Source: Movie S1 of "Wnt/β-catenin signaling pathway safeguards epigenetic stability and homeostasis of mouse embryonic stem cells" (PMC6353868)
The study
The authors grow mouse embryonic stem cells in serum + LIF medium for few passages ("young") or many passages ("old"), and compare their Wnt/β-catenin signalling, DNA methylation and ability to differentiate.

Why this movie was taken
It is part of the test of differentiation capacity. Young-passage E14 cells (129/Ola, about passage 14, not genetically modified) were made into embryoid bodies by removing LIF: hanging drops of 400 cells for 2 days, then suspension culture, then plating on gelatin-coated dishes at day 5. The movie shows an embryoid body at day 12 of differentiation. Single panel, transmitted light in greyscale, no fluorescent marker; darker areas let less light through. One frame every 10 s, 31 frames, with a printed clock (mm:ss) running from 00:00 to 05:00. Scale bar 1000 µm. Companion movies show the GS1 line and old-passage cells.

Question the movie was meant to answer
Does the plated embryoid body show any activity or change over five minutes, and if so, where and with what pattern in time?

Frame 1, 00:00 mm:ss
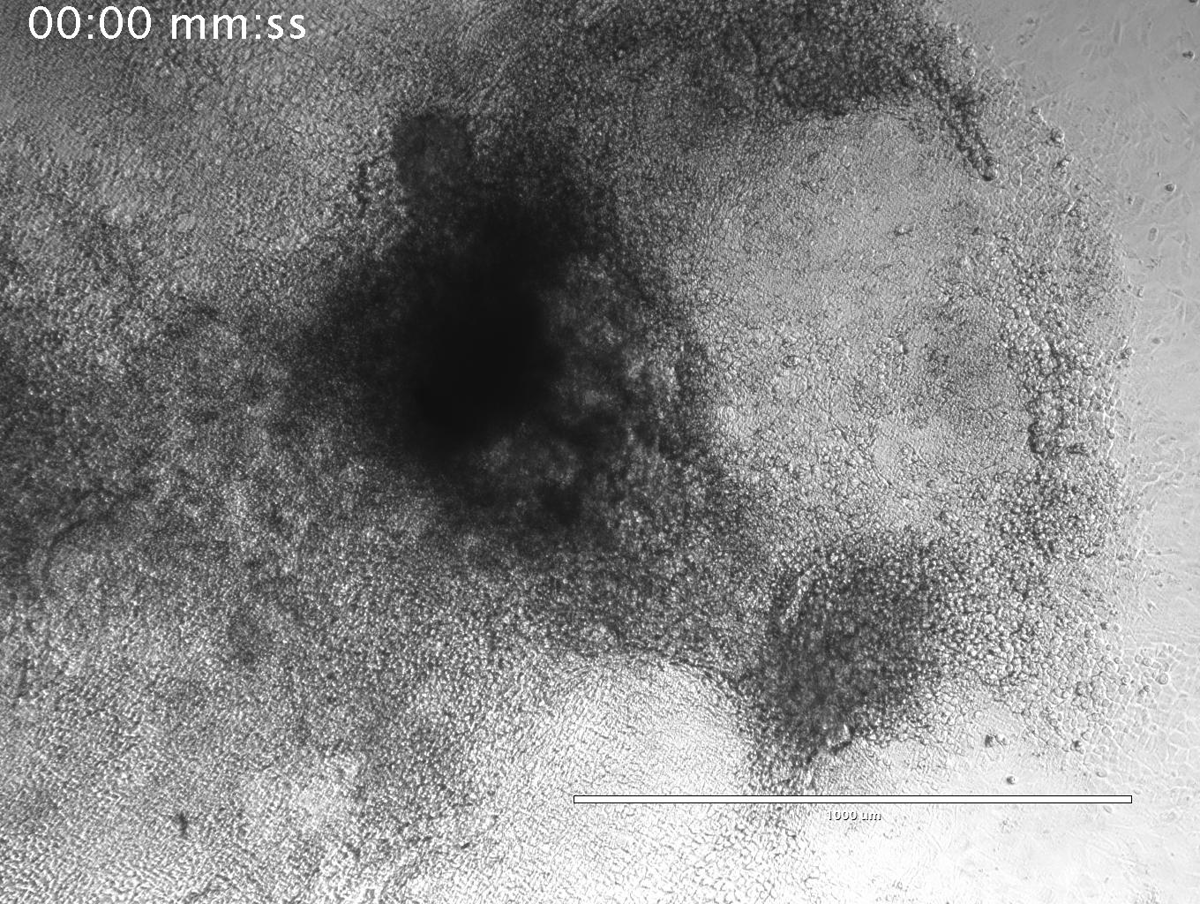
This embryoid body began as a few hundred embryonic stem cells, which LIF, acting through STAT3, helps to hold in self-renewal. With LIF gone, aggregated cells normally leave pluripotency and signal to one another through Wnt, Nodal and BMP, giving rise to derivatives of all three germ layers. By day 12 the body has attached to the gelatin and spread: a core too thick to pass light sits within a multilayered outgrowth of small, packed cells, with secondary mounds and thinner sheets between them, and flat, well-separated cells lie on the dish beyond its edge. Cells in the thin sheet below the core line up in curved rows, which suggests tension or crowding, but shape alone cannot identify their lineage.

The five minutes test whether any of this tissue is functionally differentiated. In other mouse cultures, cardiomyocytes usually appear from about day 7 to 8 and contract spontaneously, as calcium cycling drives their sarcomeres and gap junctions couple neighbours; crawling or division would change the tissue far more slowly. A single frame cannot show whether anything contracts. Because such beats often last under a second, frames 10 s apart would catch scattered phases of contraction, so they could reveal a moving patch but not its true rate.

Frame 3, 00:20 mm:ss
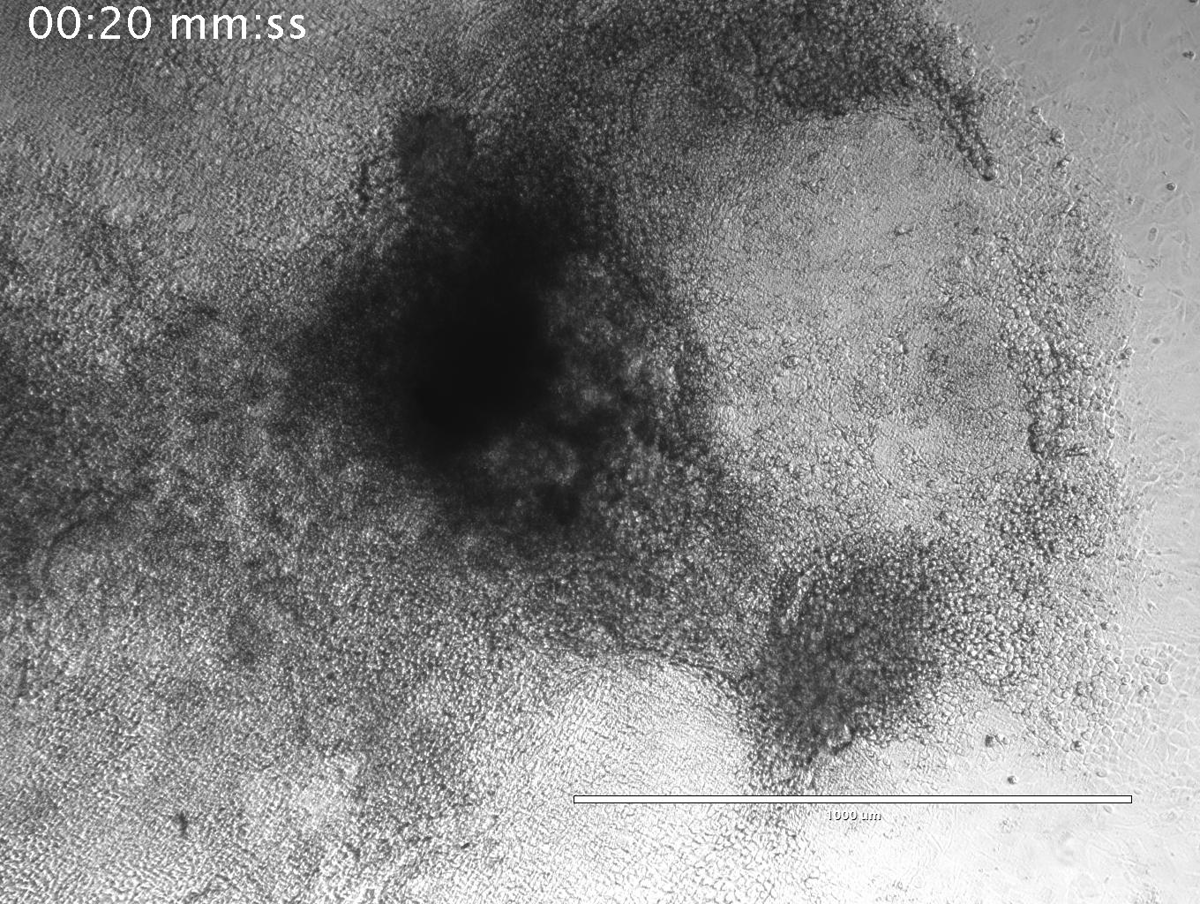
A contractile patch has probably twitched in this embryoid body's thin outgrowth, well away from the core and the secondary mound. By 00:10 cells on opposite sides of that patch have drawn toward a common centre by roughly 5 to 10 µm, and by 00:20 they are back. A two-sided inward movement that reverses within 10 s fits a local shortening followed by elastic recoil. Crawling cells typically take many minutes to go that far, and passive slippage should not undo itself.

The core and its surroundings change less. By 00:20 the upper lobe has shifted slightly away from the core, the core's margin just below the lobe has moved by about 4 µm, and the band of cells between core and mound has eased about 2 to 3 µm away from the mound. The mound itself moves less than 2 µm and the outer rim not measurably, so stage drift is unlikely. These parts may be at some phase of their own contraction, but such small shifts cannot say which. Cardiomyocytes are the likeliest source at this age; smooth or skeletal muscle remains possible.

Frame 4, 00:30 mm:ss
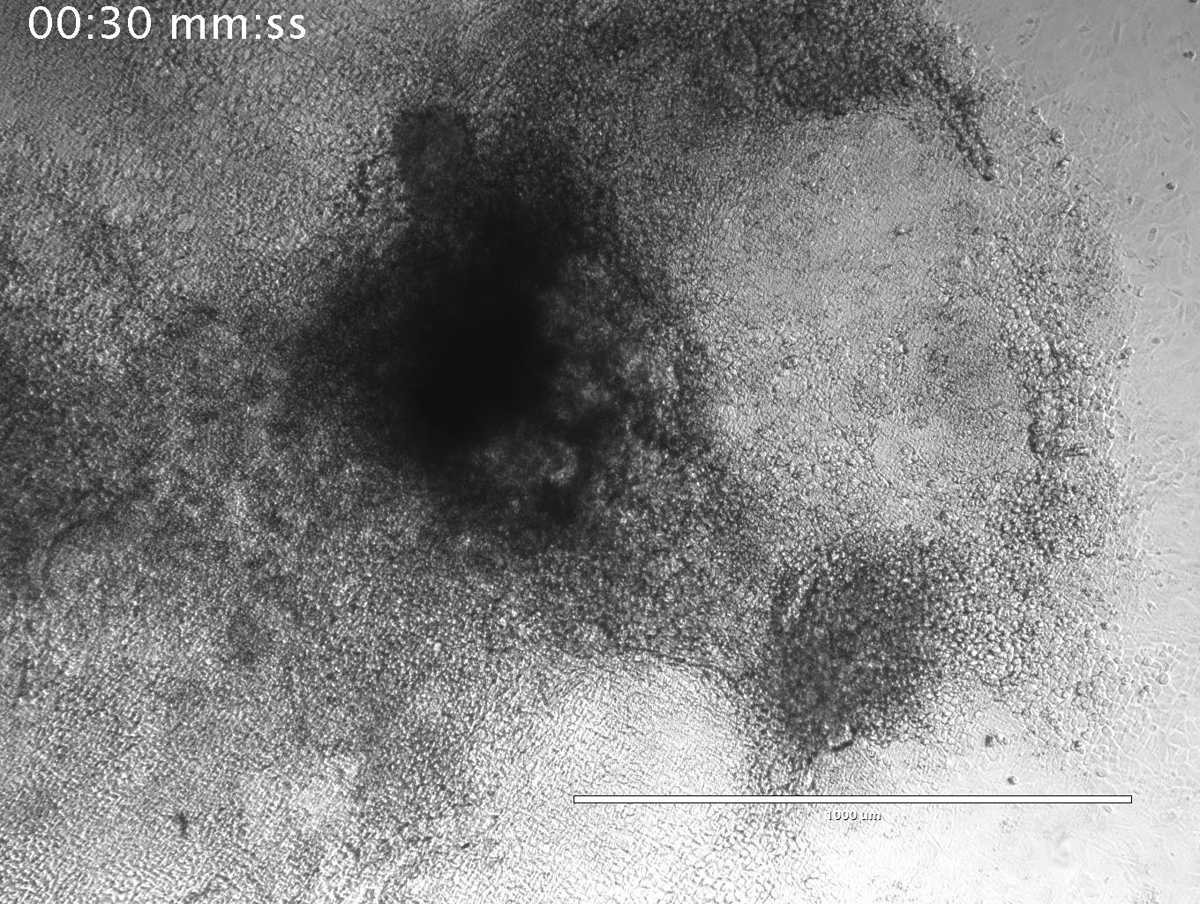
The contractile tissue between core and mound has probably relaxed, letting parts that were held together spring apart within 10 s. The band moves about 9 to 10 µm away from the mound, carrying the dense clump in the core's lower flank some 8 µm the same way. The secondary mound moves 3 to 5 µm in the opposite direction, and the upper lobe shifts about 3 µm away from the core. The flank's thinner patch also regains a bright, curved edge. The outer rim stays anchored.

Tissue on two sides separating at once is what release of a shared inward pull would produce, whereas slippage of the core would carry neighbours one way. If so, the body was already contracted at 00:00, 00:10 and 00:20. A single twitch lasts about a second or less, so those three samples may have caught different beats; a longer-held contraction is also possible. The place where the two sides were drawn together, between flank and mound, is the likeliest site of the motor, probably cardiomyocytes. Repetition is still needed to establish beating there.

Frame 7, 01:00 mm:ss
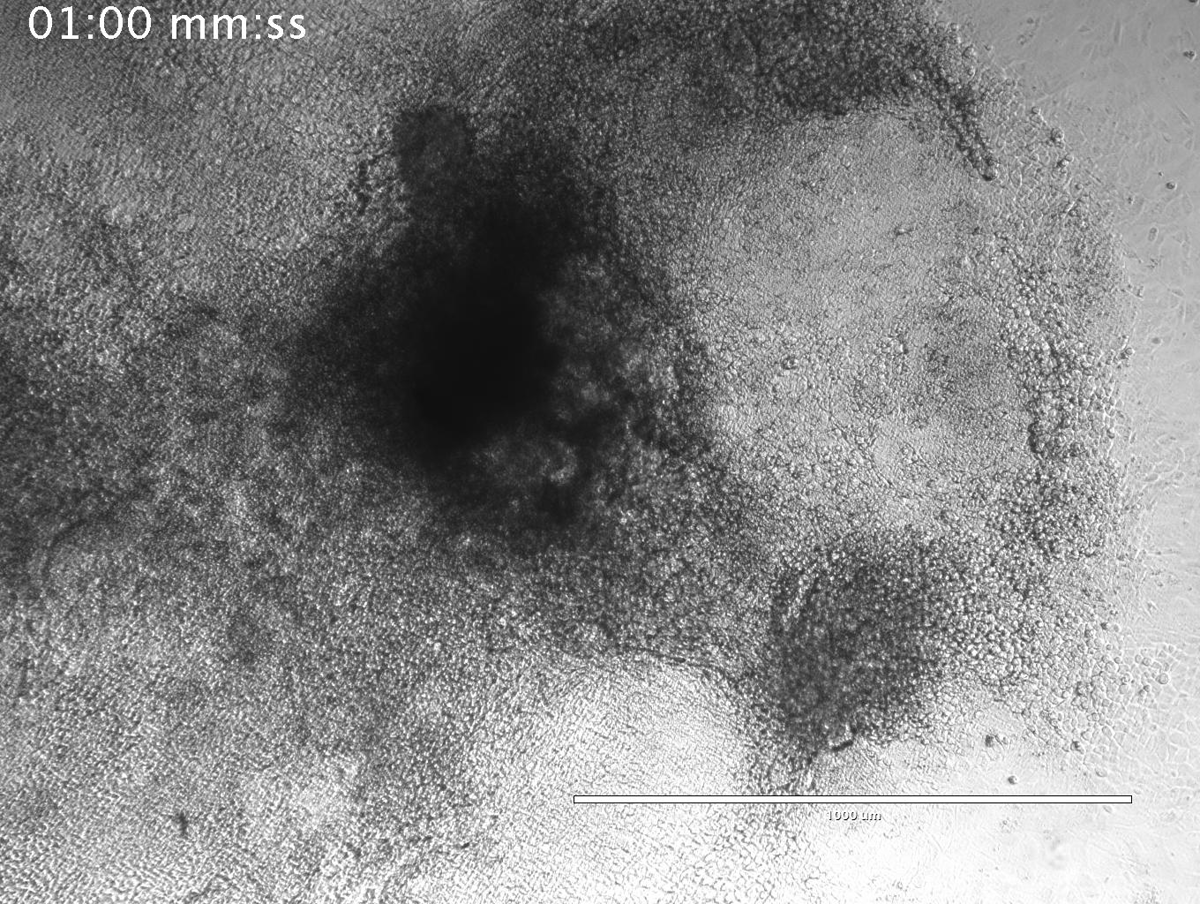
The core and band have come to rest, or were caught in the same state at each sampling, but the secondary mound has probably twitched. From 00:30 to 01:00 the core's lower flank, its dense clump and the band keep their place to within about 1 to 2 µm. At 00:50 the mound's core-facing side and its lower tip draw toward each other by about 3 µm each, and by 01:00 they have returned. The outer rim is steady.

This small, reversible movement suggests that the mound contains contractile cells of its own, or is coupled closely to cells that do. It could be an isolated local contraction, or an early or late moment of a larger beat in which band and mound do not move in step. The shape seen at 00:30, 00:40 and 01:00 is probably the relaxed one, because a twitch would be unlikely to look identical in widely spaced samples. Beats could still have fallen between frames, so this is not evidence that the core paused.

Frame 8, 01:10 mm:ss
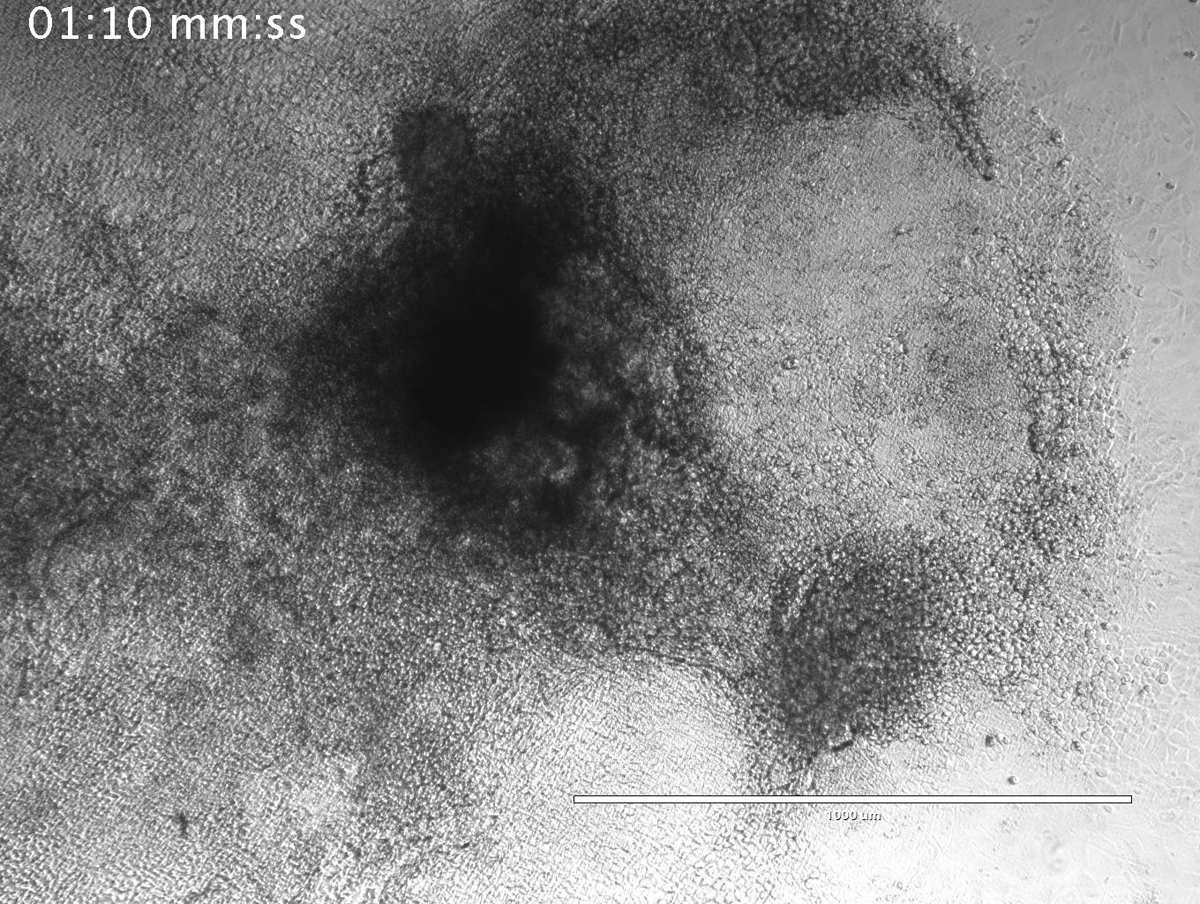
The embryoid body did not visibly move between 01:00 and 01:10: core, flank, band, upper lobe, secondary mound and rim all keep their place to within about 1 µm. The whole field is slightly dimmer, including cell-free ground, so the flank's lower brightness reflects illumination rather than bunched tissue.

The contractile cells were therefore resting at this sample, or were caught again in the relaxed phase of a beat. Because the shape matches the one reached at 00:30, relaxation appears to return the tissue to a fixed elastic set point. Two matching samples 10 s apart say nothing about beats completed between them.

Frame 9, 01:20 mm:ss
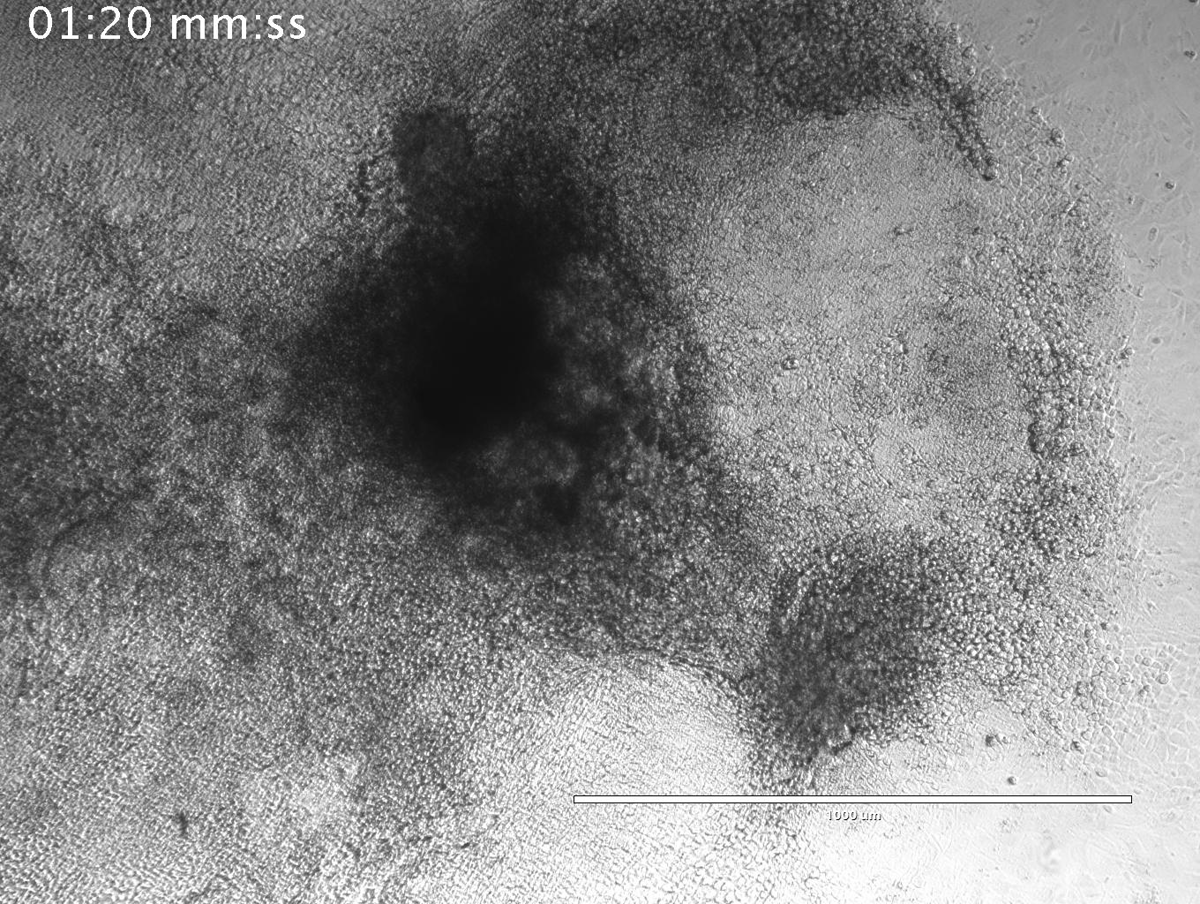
The contractile tissue between core and mound has probably shortened, drawing its two sides together. The band moves about 10 µm toward the mound and takes the flank's dense clump with it by about 8 µm, while the mound moves about 5 µm toward the band and its lower tip is pulled up by as much. The upper lobe shifts about 3 µm toward the core. The flank's thinner patch loses its bright detail as thick tissue slides past it. More than half a square millimetre moves, yet the outer rim stays put, which argues against stage drift.

These displacements almost exactly reverse the release at 00:30, so the same tissue has now been loaded again through the same attachments. Slippage would not repeat itself in this way; contraction, most likely of electrically coupled cardiomyocytes, would. Because tissue converges between flank and mound, that bridge is the probable motor, and the lobe and distant core margin are more likely pulled along passively. Rate and cardiac identity remain unshown.

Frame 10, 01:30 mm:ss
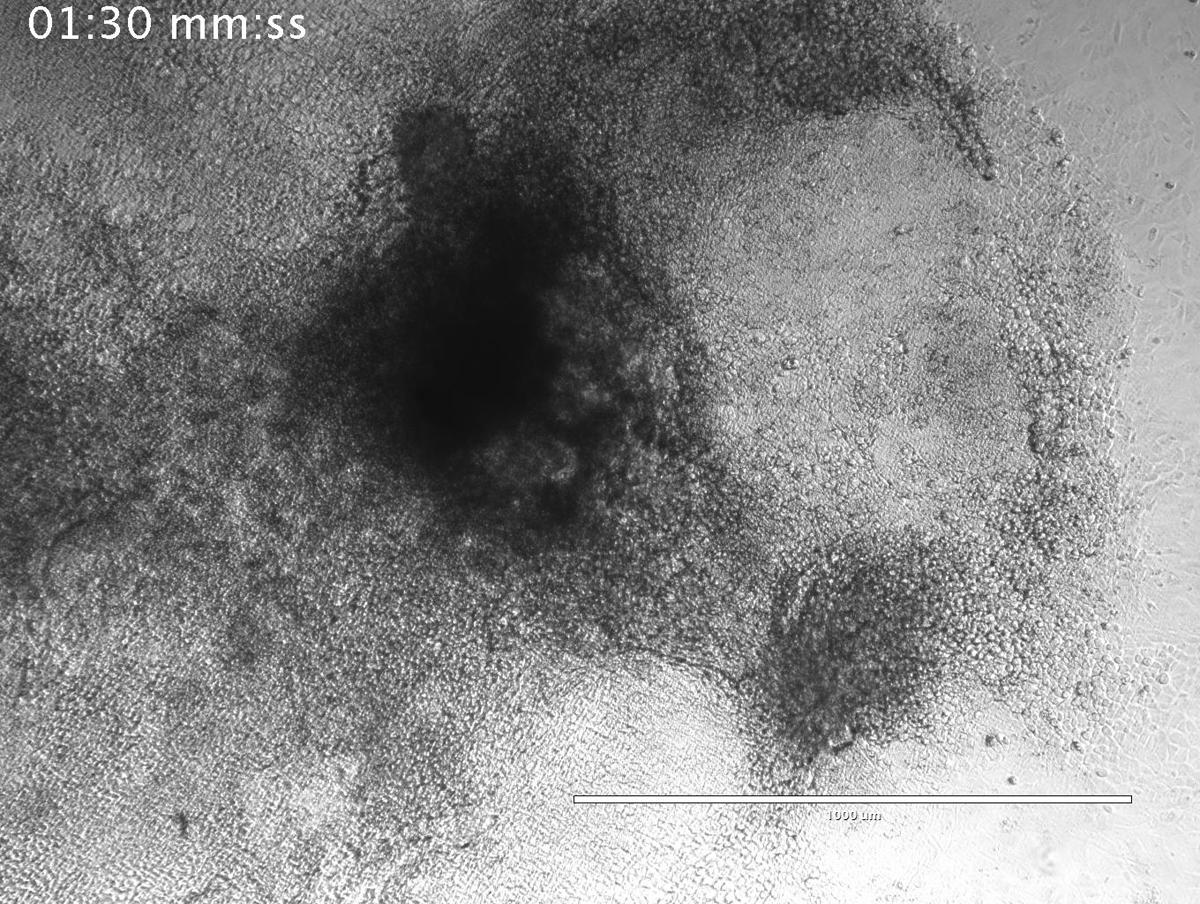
The contractile tissue has largely relaxed, but the band and the mound have not recovered together. The band and the flank's dense clump have recoiled most of the way, moving about 8 and 6 µm away from the mound, and the flank's thinner patch regains its curved bright edge. The upper lobe has also moved back out by about 2 µm. The secondary mound remains some 3 µm from its earlier resting position, with its lower tip still drawn up. The outer rim stays put.

A reversal within 10 s is strong support for contraction and elastic recoil over a settling slip. The mound being displaced while the band is nearly relaxed resembles 00:50, and suggests that mound cells shorten or relax at a different moment in the beat, as expected if excitation takes time to cross the bridge or if the mound has its own contractile group. This sample may also belong to a later beat than the one seen at 01:20. Cardiomyocytes are the likeliest source.

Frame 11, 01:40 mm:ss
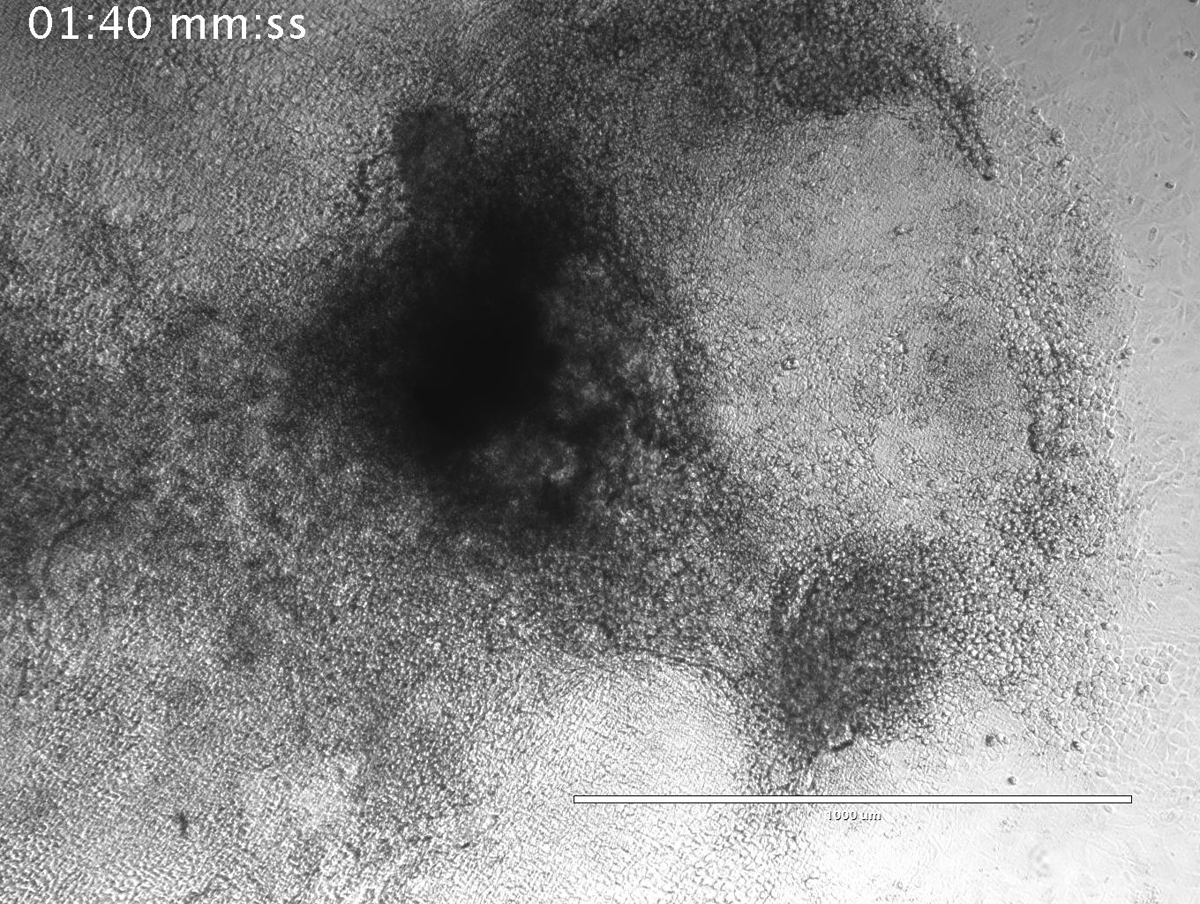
The embryoid body has now recoiled completely. The band moves its last 2 µm away from the mound, and the secondary mound and its lower tip, which were still drawn in at 01:30, move about 3 µm back out. Flank, clump, lobe and mound all lie within about 1 µm of where they were at 01:00 and 01:10, and the outer rim is still.

Return to the same shape after a pull of about 10 µm shows that the deformation stored elastic energy in tissue and matrix rather than tearing attachments or rearranging cells. That is what passive neighbours of a contractile patch should do, and it makes contraction and relaxation, most likely of cardiomyocytes, much more likely than slippage. The intermediate state at 01:30 followed by this resting one could be two moments in one slow relaxation, but with 10 s between samples they more probably belong to different beats.

